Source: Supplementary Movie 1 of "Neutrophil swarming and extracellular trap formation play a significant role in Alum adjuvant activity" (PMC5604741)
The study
The authors inject antigen, with or without the aluminium adjuvant Alum, into the ear pinna of mice and study the early reaction of innate immune cells at the injection site and its part in adjuvant activity.

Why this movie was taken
It is the antigen-only control, to be compared with antigen plus Alum. An anaesthetised LysM-eGFP reporter mouse was injected in the ear pinna with ovalbumin (OVA) alone about 10 min before intravital multiphoton imaging. Green is eGFP in myelomonocytic cells; neutrophils are the brightest, and dim cells are presumably resident macrophages. Blood vessels could be highlighted with intravenous quantum dots; the grey to reddish signal may be these, but no colour key is given. Blue is not explained; it may be second harmonic signal from collagen. Single panel, 21 frames, about 31 s apart by the printed clock, for about 10 min. Scale bar 50 µm.

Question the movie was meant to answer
How many GFP-positive cells are present at the site after antigen alone, where are they, and how do they move or change over time?

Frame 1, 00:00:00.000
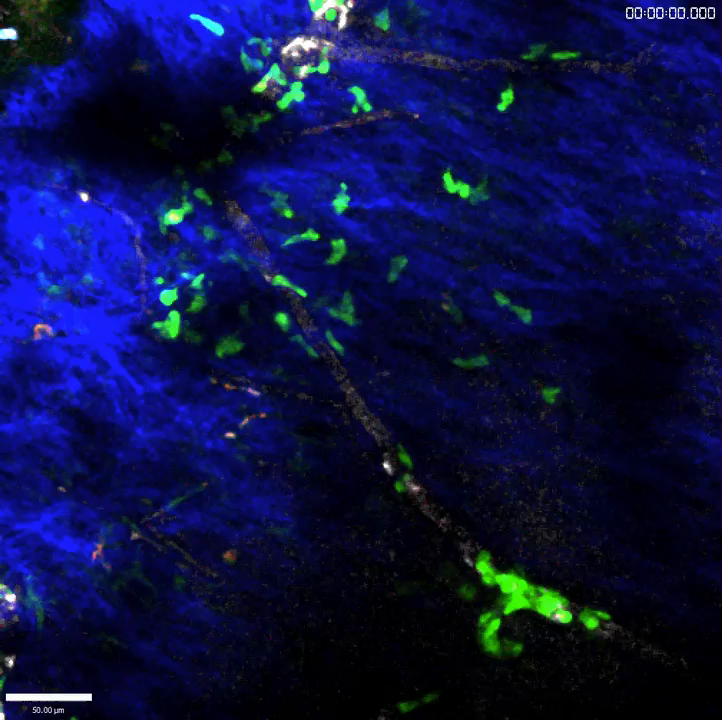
The mouse ear dermis is a collagen-rich sheet threaded by small vessels and patrolled by myeloid cells. In this LysM-eGFP mouse, neutrophils carry the most reporter, while the dimmer cells are presumably resident macrophages. Neutrophils normally circulate in blood; after tissue injury, macrophages and other resident cells are known to release signals that make venule walls adhesive, so neutrophils arrest, cross and crawl through the matrix. OVA alone is a weak stimulus, so this control tests how much of that response the needle, fluid and antigen provoke without Alum.

About 10 min after injection, the tissue already holds several dozen GFP-positive cells, unevenly spread. The brightest, probably neutrophils, pack into a branched clump roughly 70 µm long on one narrow vessel, which suggests local arrest or exit there; this view cannot separate cells inside the lumen from those just outside it. A second group gathers around strongly labelled material at another vessel, perhaps pooled or leaked tracer, or autofluorescence. Between the vessels, single cells lie scattered through the probable collagen, some rounded and others elongated or irregular, as crawling cells can be. Dimmer, irregular cells among them fit resident macrophages. One frame cannot show which cells are moving, or whether they arrived after the injection.

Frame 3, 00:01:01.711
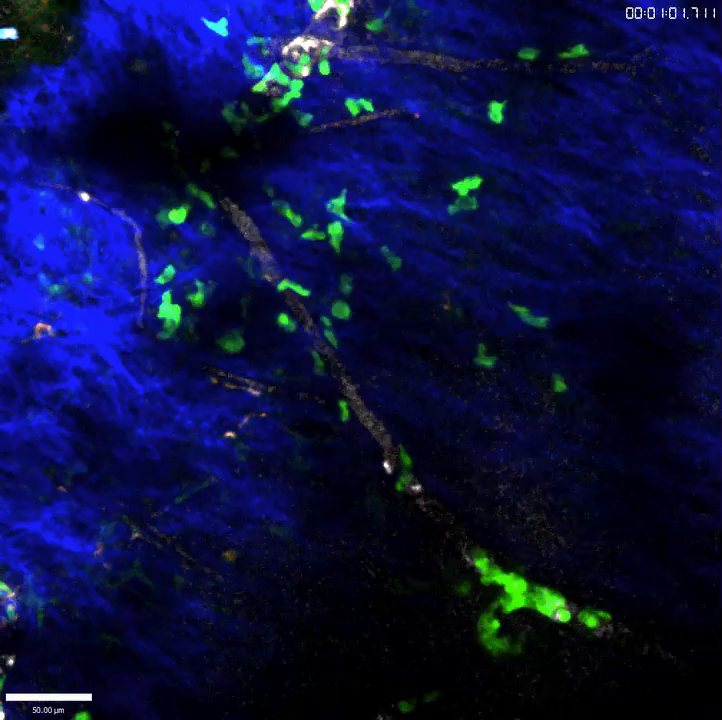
The scattered myeloid cells are alive and crawling, while the vessel-associated clump stays put. In the matrix to the right of the long vessel, several cells shift by roughly 5–10 µm in a minute, within the range reported for neutrophils crawling in tissue. They head in different directions, as in local searching rather than migration toward one strong attractant, though a minute is short. Cells near the upper vessel round up or change outline, consistent with actin-driven protrusion and contraction. Beside the middle of the long vessel, a cell comes into view within 31 s, then turns by about a right angle while still a few micrometres short of the vessel; it may have crawled up from another depth, so this need not be an exit from blood.

The clump keeps its branched shape and no cell clearly leaves it, which suggests adhesion or confinement. Some of the moving cells are dim, so the earlier reading of dim cells as macrophages needs caution: some may be monocytes, or neutrophils lying out of focus. Overall cell number looks similar.

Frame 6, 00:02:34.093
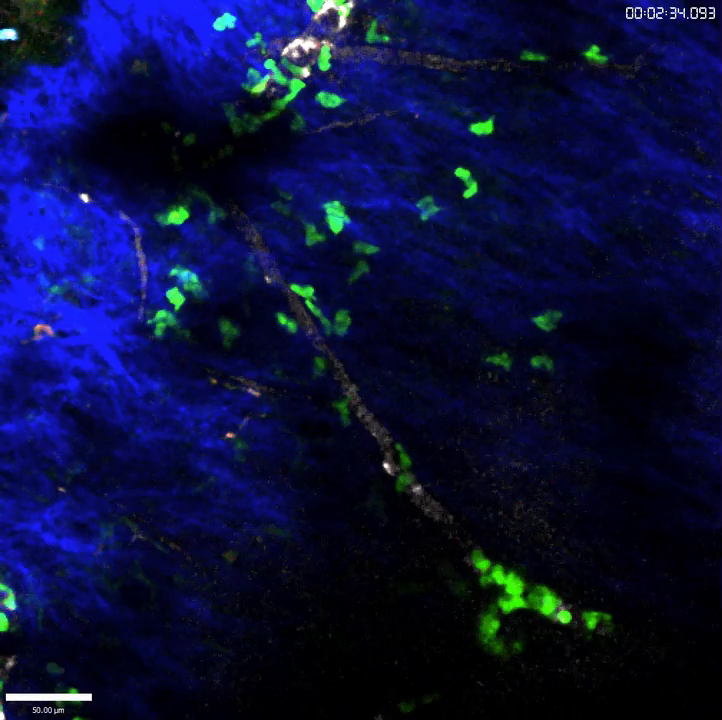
Two behaviours now separate clearly: myeloid cells in the matrix keep crawling, while the vessel-associated clump holds its place. To the right of the long vessel, one dim cell leaves its brighter neighbour and covers about 20 µm in 92 s, roughly 13 µm/min. Others nearby mostly move 10–15 µm in differing directions, which still argues against one dominant attractant across this area. Near the left-hand vessel, a bright irregular mass spreads, then resolves into a compact cell and a dimmer one, probably neighbours separating.

The clump now resolves into rounded bodies about 10 µm wide, supporting many packed leukocytes, probably neutrophils, though a small focus shift may have revealed them. Their round shape and fixed positions fit arrested cells. At lower left, a small cell appears, is seen about 20 µm away 31 s later, then is gone. If it is one cell, that is fast for crawling, so it may be travelling in a capillary. At the lower-left edge, bright cells have appeared beside tracer-like material, nearly doubling the GFP-positive area there. This could be local arrival or movement in from outside the field; elsewhere numbers show no obvious rise.

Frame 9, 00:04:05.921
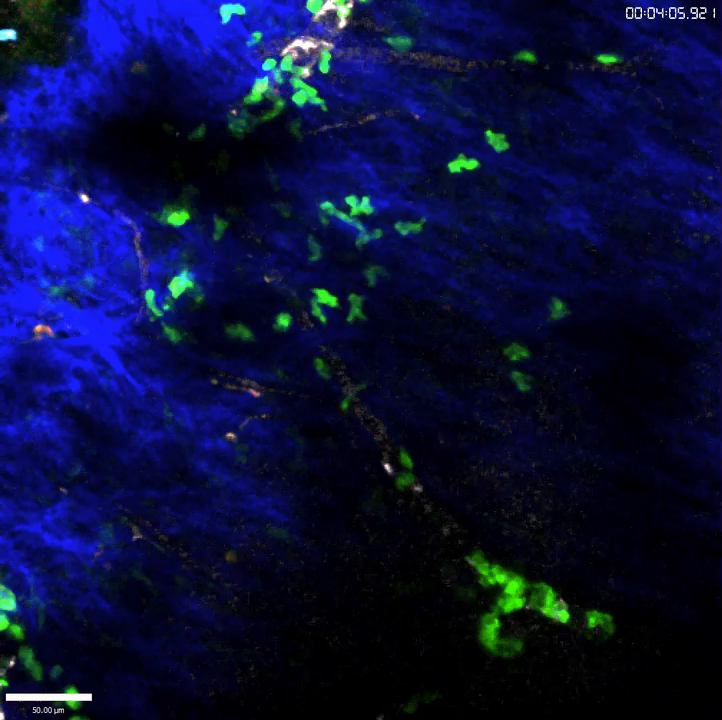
The myeloid cells in the matrix keep crawling and reshaping, as if searching locally, while the packed clump still does not disperse. Two bright cells below the upper vessel each move about 10–12 µm, and one passes from crescent to lobed to dumbbell-shaped, as actin-driven protrusion and squeezing between fibres would produce. To the left of them, a compact cluster opens into a lobed cell and a thin strand, probably one or more cells stretching through the collagen. The bright cell lying on the long vessel extends an arm, then shifts about 10–15 µm off the vessel line into the matrix. Headings still differ between neighbours.

Along its whole visible length, the long vessel loses roughly half or more of its presumed tracer signal within about a minute of 02:34, most completely in its upper half. The left-hand vessel largely keeps its signal, and the probable collagen is as bright now as at 02:34, so altered filling or flow fits better than a focus change. The packed leukocytes might contribute, but nothing shows flow directly. At the lower-left edge, the GFP-positive area nearly triples as cells appear in a line leading into the field. They could be arriving along a vessel or through the tissue, or moving in from another depth; elsewhere there is no clear increase.

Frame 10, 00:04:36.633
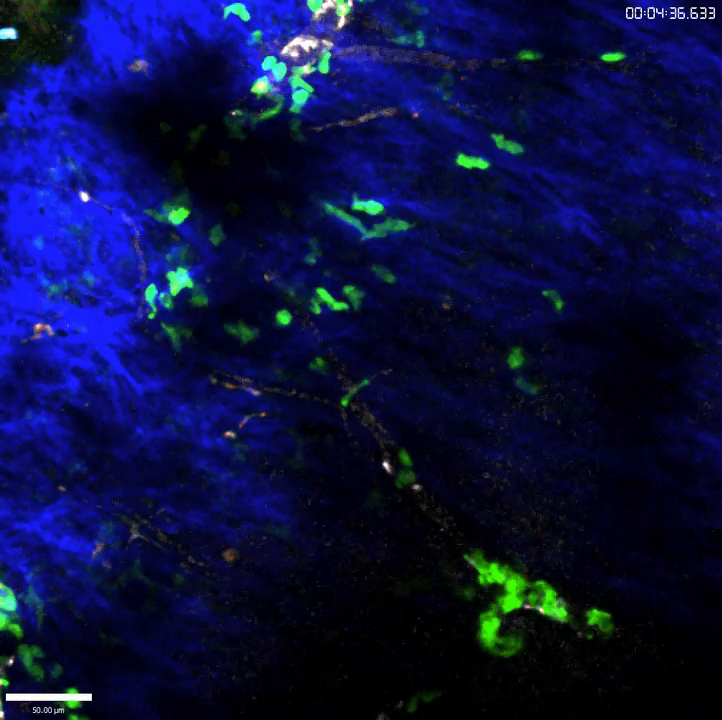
The matrix cells now stretch out as they crawl, and several line up with the probable collagen, as if using its fibres as tracks. To the right of the long vessel's upper end, the lobed cell and thin strand become a compact cell beside long, slim bodies that meet in a V; they may be overlapping neighbours rather than cells in contact. The two bright cells below the upper vessel elongate and both move about 7–9 µm rightward in 31 s. That shared direction slightly weakens the earlier emphasis on mixed headings, but fibre guidance could explain it without an attractant.

A cell on the long vessel lengthens along a fine side branch that has just become visible, so it may be in or against a capillary. Other vessel segments and dim cells also come into view as the collagen signal brightens, suggesting a small depth shift. The clump stays put, and a thin line of bright non-GFP material appears in its crook; faint tracer in the adjoining vessel argues against assuming complete blockage. The lower-left group gains about a fifth in GFP-positive area, though the depth shift may contribute; elsewhere there is no influx.

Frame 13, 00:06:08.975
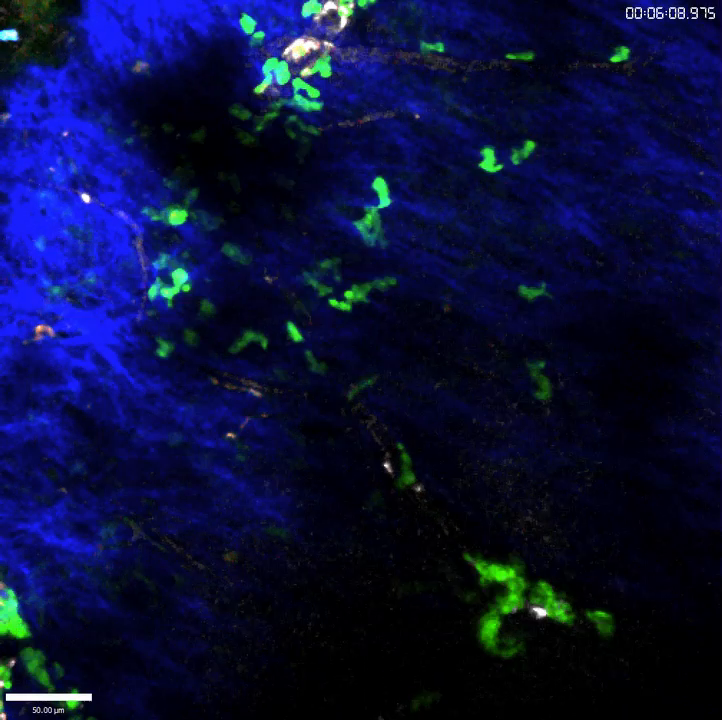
The matrix myeloid cells keep crawling by extending, constricting and turning, without massing at any new point in the matrix. Between the left-hand and long vessels, a round cell becomes dumbbell-shaped and then slim as it advances about 10 µm, as if squeezing through a gap; a dimmer neighbour moves about 15 µm. The slim bodies of the V draw in to a broad mass while the bright cell beside them swings upright, across the fibres, so collagen alignment is at most a partial guide. The two cells below the upper vessel drift right only about 9 µm in 92 s, while a cell further down moves left.

Cells along the upper vessel shift a few to about 15 µm in differing directions, far too slow for free flow, so they are probably crawling on its wall, inside or out. The clump stays anchored. Bright non-GFP material in its crook thickens from a thin line to a compact deposit, possibly trapped tracer, while the long vessel's own tracer sinks to its faintest so far. At the lower-left edge, separate cells have merged into a dense mass with a dimmer column leading inward, and GFP-positive area is up by about a fifth. Local accumulation therefore continues there, without an influx across the field.

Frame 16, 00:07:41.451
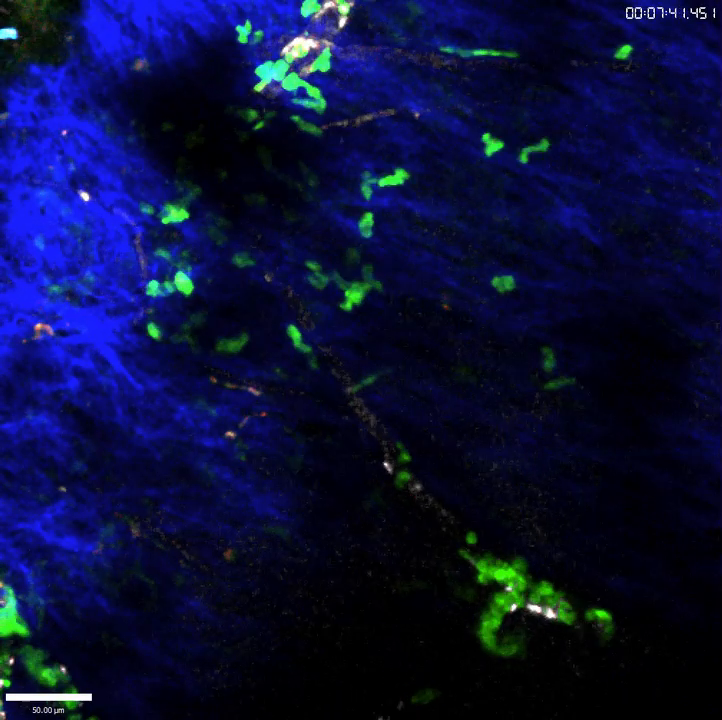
The myeloid cells keep migrating individually while the clump stays anchored. To the right of the long vessel's upper end, the broad mass resolves into a dim cell and a brighter compact one about 20 µm apart, and their bright neighbour turns and advances rightward by about 10 µm. A cell farther right heads left at roughly 11 µm/min, so local searching still fits better than convergence. On the upper vessel, two cells approach and form a strand about 45 µm long, probably both stretched end to end along its wall.

The long vessel's tracer signal partly returns, to about half its early level in the middle stretch but little near the clump. The clump has not dispersed, so its presence alone does not explain the earlier fade; the collagen signal does not brighten, so refocusing is an unlikely cause of the return. The bright material in the clump's crook doubles in area and becomes a beaded line, as tracer in a narrow lumen might. A small round body appears about 10 µm from the clump's upper end, either one arriving leukocyte or a cell coming into focus. The lower-left group grows only slightly, with no influx elsewhere.

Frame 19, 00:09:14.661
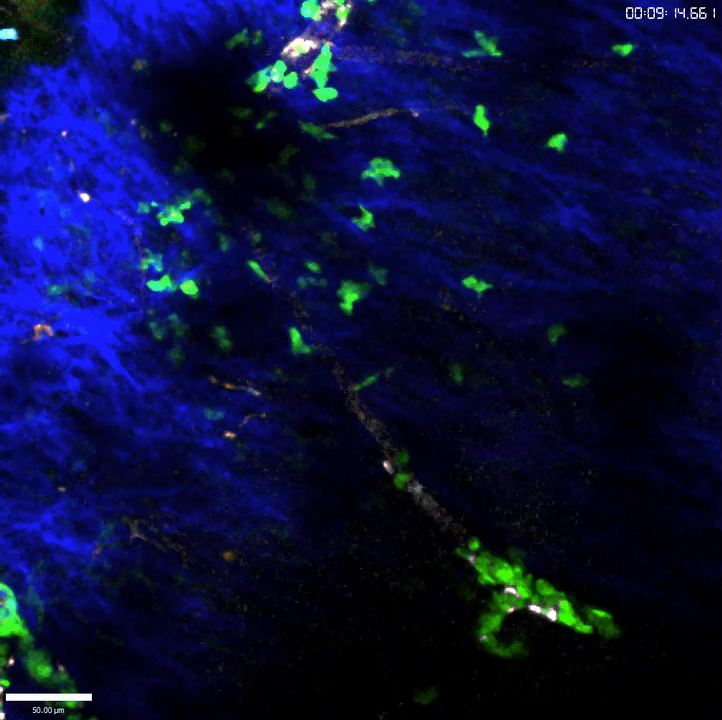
The matrix myeloid cells keep crawling independently and the clump remains anchored, but cells within it now change shape. Along its lower-right arm, rounded bodies lengthen and close the gap to a previously separate cell, as leukocytes crawling or spreading on the vessel wall would, though a focus shift could contribute; the opposite arm dims. The small body near its upper end is gone at 08:13, and a bright round body lies close against that end at 09:14. This may be the same leukocyte moving in or another arriving, so lasting attachment is not shown. Tracer beside that end regains about its early level, again arguing against complete blockage.

The two cells below the upper vessel part company, one moving about 15 µm upward and the other about as far rightward, so their earlier shared drift was temporary. The farther cell continues left at about 10 µm/min. On the upper vessel, the long strand shortens into a branched body, consistent with retraction. A dim cell brightens, slims and advances about 10 µm to the long vessel's upper end, perhaps rising into focus. The lower-left group holds its size, and there is no convergence elsewhere.

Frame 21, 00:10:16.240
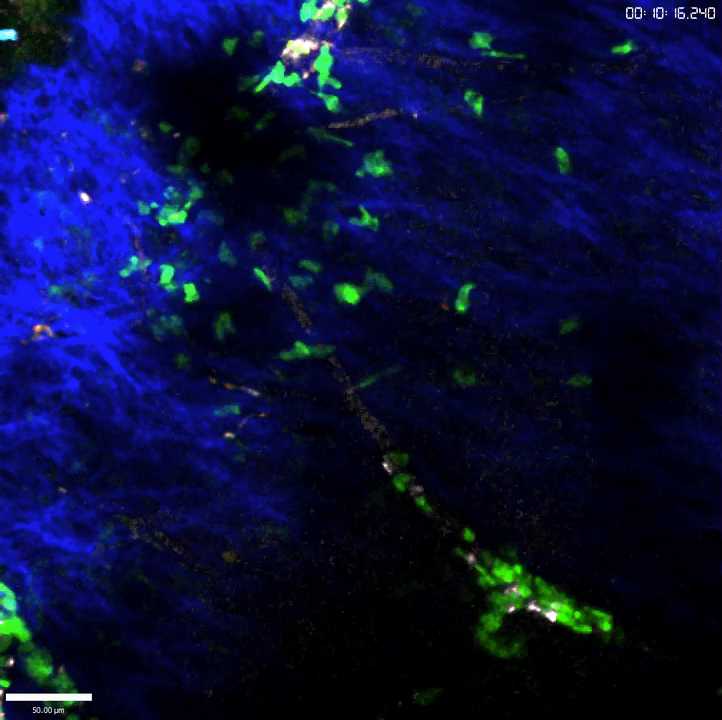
The myeloid cells in the matrix end the interval as they began, crawling and reshaping separately, while the main change is inside or against the long vessel. The round body at the clump's upper end is missing at 09:45; by 10:16 a small body lies about 7 µm farther up, with a gap to the clump, and a slim cell lies between it and the earlier pair. These may be new arrivals, one body shifting, or a focus effect. Tracer in this stretch had already dimmed at 09:45, before the slim cell appeared, and partly recovers by 10:16, so its filling fluctuates. Leukocytes lodging and releasing in a narrow lumen could do this, as could changing flow.

Higher on that vessel, a compact cell stretches to about 30 µm, reaching across the vessel line, over or under it. The two cells below the upper vessel move farther apart, about 11 µm each, and the branched body above them becomes a rounded cell and a thin strand, supporting two cells.

Thus, over about 10 minutes, OVA alone is accompanied by active local searching, a persistent vascular clump and a clear local increase at the lower-left edge, without a field-wide influx. Without an uninjected ear, how much the injection caused remains unknown.

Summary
The ear dermis holds GFP-positive myeloid cells in two main states: cells crawling singly through the probable collagen and cells held at vessels. Neutrophils are known to crawl by actin-driven protrusion, squeezing between fibres and adhering to activated venule walls. At 00:00, about 10 min after OVA, several dozen cells are already present. By 02:34, matrix cells are moving in differing directions, mostly at about 4–13 µm/min. They stretch at 04:36, some along the fibres, then round up, branch and turn at 07:41 and 10:16, without converging on one point. This resembles local searching. The branched clump on the long vessel, probably packed neutrophils, stays anchored throughout. Its cells look rounded at 02:34 and more elongated along its lower-right arm by 10:16, when small cells also lie on the vessel just above it. The long vessel's tracer fades after 02:34, is faintest at 06:08 and partly returns, while bright non-GFP material builds up in the clump's crook from 04:36. At the lower-left edge, a second dense group forms, mostly before 05:08, so local recruitment there is a real possibility.

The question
The movie answers this partly. After OVA alone, roughly 50 GFP-positive cells are visible, though clumping prevents an exact count. They lie in the vascular clump, around the strongly labelled upper vessel, near the left-hand vessel and scattered through the matrix (00:00). From 00:00 to 10:16, GFP-positive area at the lower-left edge rises about twelvefold, from roughly 70 to 865 µm², while the rest of the field falls by about a tenth. There is thus local accumulation but no field-wide influx or swarm in the matrix. Location and movement are shown well: individual crawling, with the clump staying put. Where the new cells come from is not settled, because they appear at the image edge, cells change depth and the first 10 min are missing. In other work, sham injection of the ear drew neutrophils within 1 h, at least partly through needle injury (PMC3280984). This movie alone cannot show what Alum adds, or what the needle causes.

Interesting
1. The anchored clump reshapes while bright material in its crook grows from about 10 to 80 µm² (04:36 to 09:14), during and after the long vessel's tracer fade. This could be tracer trapped by unsteady flow, or leakage. Collagen brightness does not follow the tracer, so focus alone is an unlikely cause of the fade. I am confident of the changes, not of the cause. Fast line scans of labelled red cells, an endothelial label and z-stacks would test it.

2. The lower-left group is sparse at 00:00, gains bright cells at the edge by 02:02, then forms a line leading inward beside tracer-like material. This could be cells packing in a vessel, exit from one, or migration from outside the field. The increase is clear, and the collagen there keeps its pattern, which makes a simple depth shift less likely. A wider, deeper field with cell tracking, with and without blocking leukocyte adhesion, would distinguish these.

3. Two dimmer cells midway down the long vessel hold position from 00:00 to 10:16, though they change shape, while matrix cells travel. They may be perivascular macrophages, or arrested leukocytes. Their stability is fairly certain, their identity a guess. Labelling with Ly6G and a macrophage marker such as CD206, plus a vessel-wall stain, would test it.

